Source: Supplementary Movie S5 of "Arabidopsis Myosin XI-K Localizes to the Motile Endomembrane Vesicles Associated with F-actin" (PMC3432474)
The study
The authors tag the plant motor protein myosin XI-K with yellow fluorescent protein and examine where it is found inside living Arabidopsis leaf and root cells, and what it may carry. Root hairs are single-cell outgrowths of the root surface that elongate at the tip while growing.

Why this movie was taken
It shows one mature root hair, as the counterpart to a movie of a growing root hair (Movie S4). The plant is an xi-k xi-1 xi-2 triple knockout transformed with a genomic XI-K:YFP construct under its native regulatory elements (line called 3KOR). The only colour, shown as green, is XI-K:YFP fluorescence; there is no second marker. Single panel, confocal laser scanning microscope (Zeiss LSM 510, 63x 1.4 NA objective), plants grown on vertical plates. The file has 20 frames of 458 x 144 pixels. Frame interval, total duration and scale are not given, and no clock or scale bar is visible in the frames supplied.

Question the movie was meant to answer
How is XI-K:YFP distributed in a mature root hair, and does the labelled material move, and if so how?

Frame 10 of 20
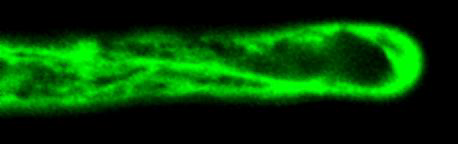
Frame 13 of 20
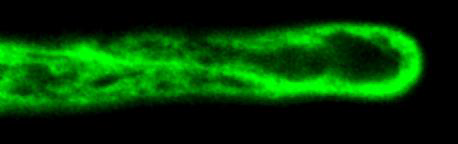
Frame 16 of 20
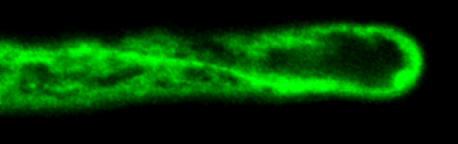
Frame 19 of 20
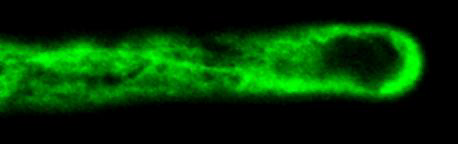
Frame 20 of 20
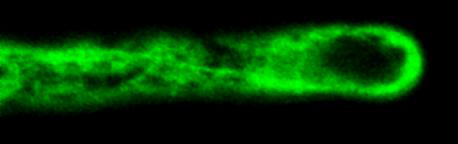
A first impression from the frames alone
Apical cytoplasm appears to change its direction around the dome. Seen: early in the movie a thick shoulder on the flank opposite the mass feeds the dome, and the layer later deepens on the mass side. From frame 16 the labelled accumulation starts at the mass-side corner and spreads round the apex to the other shoulder. Known: streaming direction follows actin polarity, and mature hairs often show rotation-like flow through the tip. Inference: a reversal needs bundles of both polarities at the tip, or pressure-like sloshing between thick and thin regions. The coarse, unknown sampling could alias the true direction.

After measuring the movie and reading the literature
Root-hair tip cytoplasm shifts; no flow reversal shown
In one mature root hair, bright cytoplasm at the tip shifts from one side to the other and partly back, but on the side where it was said to start its edge moves away from the tip, so the movie does not show the flow turning round.

The test that would settle this, following organelles or a photoactivated patch at known frame rate, cannot be done on this file. The evidence is one mature hair in one optical plane.

A mature root hair has a large vacuole and only a thin layer of cytoplasm under the wall. The first reader saw this layer thicken on one side of the tip and later on the other, and suspected that streaming had turned round. I unrolled the dome along its outline and measured the XI-K:YFP label in each frame.

The redistribution is seen. The cell does not move, and after bleaching correction the label's centre shifts from about 7 px on the shoulder opposite the mass to about 9 px on the mass side, then halfway back. The layer deepens to 38 px at frame 6 and shrinks to about 20 px. A lump sits at the mass-side corner in frames 16-19, and the opposite shoulder brightens at frame 20.

The claimed route is not seen. If the lump had spread round the apex, the pattern on the mass side should have moved towards the tip in frames 16-20. It moved away in 3 of 3 matched frame pairs near the apex and 4 of 4 further back, and at two of three levels the lump's edge advanced away from the tip. Early on, the opposite flank also moved away in 4 of 4 and 4 of 5 pairs, so it did not visibly feed the dome.

Across the movie the far flanks move away from the tip on both sides (13 of 17 and 12 of 13 pairs), beyond what shuffled frame order gives. Closer to the apex this does not hold: 12 of 18 and 10 of 17 pairs, no better than shuffling at the usual threshold. The mass-side window near the apex even changes sign, towards the tip in mid-movie and away later, but that depends on the filter and runs opposite to the claimed reversal.

The simplest account is ordinary streaming in one section: material arrives from another depth or by a strand, fills the dome and leaves. Supply and mechanism are inferred. Aliasing, sloshing and saturation in early frames remain open, so a reversal is unlikely rather than excluded.

The paper reports steady flow and no tip accumulation in mature hairs; its figure shows a thin, uneven apical layer. Reversals and turnaround near root-hair tips are already documented for mitochondria, so nothing new about flow is established here.

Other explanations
1. True reversal around the dome, on bundles of mixed polarity. For: centroid return (+9.4 to +4.8); frame 20 shoulder; opposite-near pattern moves away from the apex in 2 of 3 late pairs, as expected downstream of such a flow. Against: at its supposed source the pattern goes the wrong way in 7 of 7 late window-pairs (3 near, 4 far; windows overlap, so not independent). The one sign change found (mass-near) is towards the apex first and away later, the reverse of the claim, and filter-dependent. About 0.10.
2. Steady one-way rotation, opposite shoulder to apex to mass side. For: centroid drift in frames 4-14, mass-side motion. Against: opposite far flank moves the other way in 13 of 17 pairs. Aliasing beyond about 20 px per frame keeps it open (widening the search to 40 px left the counts nearly unchanged). About 0.12.
3. Sloshing or vacuole deformation. For: inner boundary and dome depth change strongly. Against: nothing specific; untestable without a vacuole marker. About 0.13.
4. Imaging artefact alone (focus, saturation, bleaching). Against: steady outline; shift survives bleach correction. Slow focus change not excluded. About 0.05.

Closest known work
Nearest, PMC3953408 (opened): near the tip of Arabidopsis root hairs, in 16 s, 19 mitochondria turned on an actin loop, 11 reversed on straight cables and 12 reversed without an obvious bundle; it cites acropetal actin in transvacuolar strands and basipetal actin subcortically. Same: bidirectional movement and turnaround near the tip, and an actin layout that would fit outward motion on both flanks. Differs: tracked organelles, subapical, not bulk label in a mature dome. 
PMC3792037 (opened, passages): YFP-XIK tip accumulation stable in growing hairs, gone in fully grown ones; shank spots move both ways. Differs: no mature-dome dynamics in the passages read. 
PMC12704382 and PMC4180857 came up, not opened.
Left as new: only the one-hair description of bulk apical redistribution; no new flow behaviour is established.

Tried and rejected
Central-dome lags (-60 to 60 px): erratic (-19 to +8), saturated early, not used. Half-level thickness: distorted as signal fell, replaced by fixed thresholds. Dark inclusions near the opposite shoulder (frames 5-12), viewed by eye as tracers: they drift slowly and split, no clear feed to the apex. Random-pair mean as a null: too noisy, replaced by frame-order shuffles, which supported far-flank but not near-apex direction. Earlier wording that no flank changes sign was wrong for the mass-near window and is withdrawn. Growing hairs as controls: weak.

